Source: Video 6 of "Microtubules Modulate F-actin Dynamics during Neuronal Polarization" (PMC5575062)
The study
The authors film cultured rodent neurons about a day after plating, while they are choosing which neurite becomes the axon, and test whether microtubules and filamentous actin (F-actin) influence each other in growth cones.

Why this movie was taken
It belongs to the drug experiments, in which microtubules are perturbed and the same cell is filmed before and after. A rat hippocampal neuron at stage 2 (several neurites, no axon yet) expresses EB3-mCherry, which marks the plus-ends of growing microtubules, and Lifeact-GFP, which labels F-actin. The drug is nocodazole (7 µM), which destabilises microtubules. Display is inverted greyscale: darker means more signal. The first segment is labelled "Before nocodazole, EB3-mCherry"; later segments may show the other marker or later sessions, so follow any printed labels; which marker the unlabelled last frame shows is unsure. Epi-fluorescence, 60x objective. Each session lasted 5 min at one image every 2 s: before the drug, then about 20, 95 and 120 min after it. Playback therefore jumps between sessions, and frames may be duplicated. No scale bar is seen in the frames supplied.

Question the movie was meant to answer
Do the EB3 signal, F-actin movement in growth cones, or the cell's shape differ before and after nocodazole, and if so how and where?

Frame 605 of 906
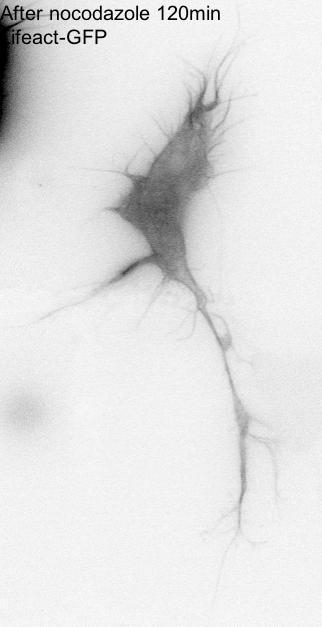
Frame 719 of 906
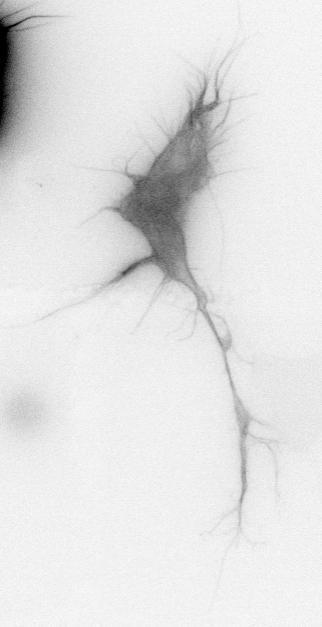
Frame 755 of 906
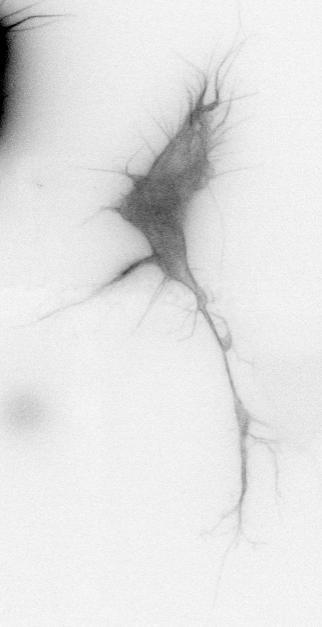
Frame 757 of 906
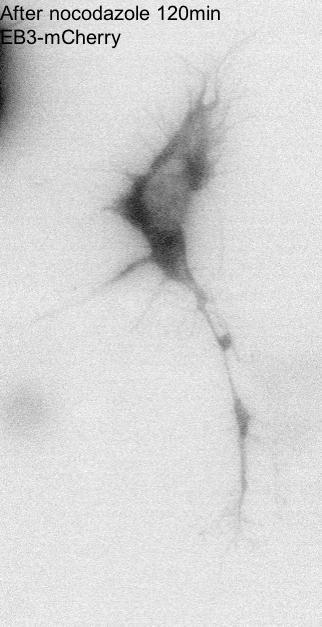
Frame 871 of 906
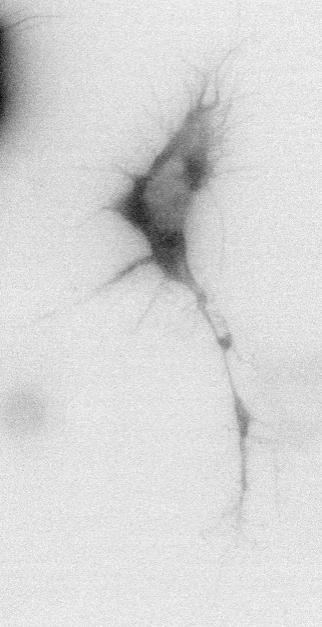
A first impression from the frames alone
Near-complete freeze of protrusion and actin flow while F-actin structures remain. Seen: at 120 min the soma, curled bundles, tip branches and rod hold their form through the Lifeact and EB3 sequences, and the neighbour's filopodia hardly move. At 95 min fingers still moved and F-actin still flowed. Actin movement therefore stops long after the shape first changes, between 95 and 120 min. Known: microtubule depolymerisation alone need not stop actin dynamics. Inference: candidates are energy failure, declining health, jammed actin turnover, or lost microtubule-based delivery of actin regulators. The shared arrest in the neighbour points to the bath or to time. Both markers probably cover the same minutes, so they are not independent evidence.

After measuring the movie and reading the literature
One drugged neuron motionless at two hours
In the one nocodazole-treated neuron filmed, all visible movement had stopped by two hours, about a hundred times stiller than 25 minutes earlier; whether the cell was dead, fixed or truly arrested by losing its microtubules was not tested.

What is missing comes first. Only one nocodazole-treated neuron is supplied, with no vehicle control, washout or viability test. The stillness is seen; its cause is not.

In 1 of 1 treated neurons, movement stops. Comparing noise-independent 32 s averages, the Lifeact image lost 9.8% of its correlation per step before drug, 14.7% at 20 min (partly drift), 7.0% at 95 min and 0.07% at 120 min; EB3 fell from 3.9% to 0.11%. Soma, shaft, left neurite and tip were all still, and kymographs are flat in both channels. Frame noise is independent, intensity is steady and fibres are sharp, so this is not a frozen file, bleaching or defocus. The remaining shift is at most about 0.3 pixel, and a synthetic drift of 1 pixel per session would have doubled the value; slower creep could be missed.

The arrest is not simply the last step of one decline. The tip did slow in steps, as the paper says, although its shape changed as well. The soma and upper processes had not slowed at 95 min, then stopped. Over the unfilmed gap tip area fell from 5,092 to 617 pixels, leaving thin fibres that did not change afterwards.

None of five other movies opened looks like this; the stillest, drebrin knockdown, is about 58-fold more mobile. None is a nocodazole cell.

My best reading, inferred at about 60%, is a non-specific end state: a dying, energy-depleted or fixed cell. Against it, fluorescence is retained, fixation is not stated for this movie, and tip slowing preceded the stop. A microtubule-dependent arrest remains possible at about 30%. The neighbour cannot decide: it shared the bath, and its visible sliver already reads as still at 95 min. The first reader's timing therefore holds for the main cell only, and its list of causes is untested.

The paper's Figure 5a already plots a flat kymograph at 120 min and calls the change progressive. Its mean after drug is 1.65 um/min against 4.73 in ten cells each, so total arrest is not the average result. I found no mention of whole-cell stillness in the passages read. Nocodazole-treated zebrafish neurons and T cells remain active, which shows that microtubule loss need not freeze those cells.

What remains is a caution: the 120 min panel needs a viability or washout control before it is read as slowed treadmilling. The 95 min session avoids that doubt, but shows slowing only at the tip.

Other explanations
1) Authors' reading, microtubule loss progressively stops F-actin treadmilling, about 30%. For: tip values fall 0.32, 0.20, 0.07, 0.001; n=10 cells show reduced mean flow. Against: at 95 min soma and upper processes were not slowed, and whole-cell long-lag change equals that before drug (0.228 and 0.217); arrest includes non-growth-cone texture; other nocodazole-treated cell types stay motile, though these are not hippocampal neurons. A mixture is possible: real tip slowing, then non-specific arrest. 2) Jammed actin turnover or cofilin rods, about 9%, by a route independent of cell death. For: dark rod in left neurite, tip retraction. Against: jasplakinolide leaves about 30% of flow at 9 min, but later times were not read; no turnover probe here. 3) Phototoxicity, counted inside the 60%. For: four dual-channel sessions; strong light lowers motility. Against: 1 of 1 taxol cells, three sessions over 4 h, kept moving; not a matched control. 4) File artefact, about 1%: excluded by independent frame noise. The neighbour does not separate drug from time or bath: it shared all three and reads as still at 95 min too.

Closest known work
Nearest: PMC5575062 (source; opened, passages and Fig. 5), same cell, already plots zero flow on one line at 120 min. Left over here: the stillness extends to the whole visible cell and EB3 channel, and soma and upper processes were not slowed at 95 min. PMC9638849 (opened, passages): zebrafish neurons in nocodazole first mostly retracted protrusions (45/54) but all then made transient ones; opposite to a freeze, in vivo. PMC2808253 (opened, passages): T cells in nocodazole keep speed and bleb via Rho/ROCK; different cell. PMC3281045 (opened, passages): jasplakinolide slows flow to about 30% with retraction; different drug, incomplete stop. PMC8119500 (opened, passages): stress and ATP depletion form cofilin-actin rods; no nocodazole. PMC8718804 (opened, passages): strong blue light lowers motility of PC3 cells. PMC6225807 (opened, passages): no comparable flow measurement.

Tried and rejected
Rejected: repeated frames, bleaching, focus loss; drift is at most about 0.3 px. The first mask for inverted-grey Videos 8 and 9 failed (reliability 0.05-0.22) and those values are discarded; redone after inversion, reliability 0.99. Area at 20 min depends on threshold and was not used. EB3 and Lifeact before drug correlate best at zero lag (0.53), so cover the same minutes; at 120 min the peak is only 0.039, too little movement to test. They are therefore not counted as independent events. Dropped: the claim that the neighbour's arrest is timed to 95-120 min.

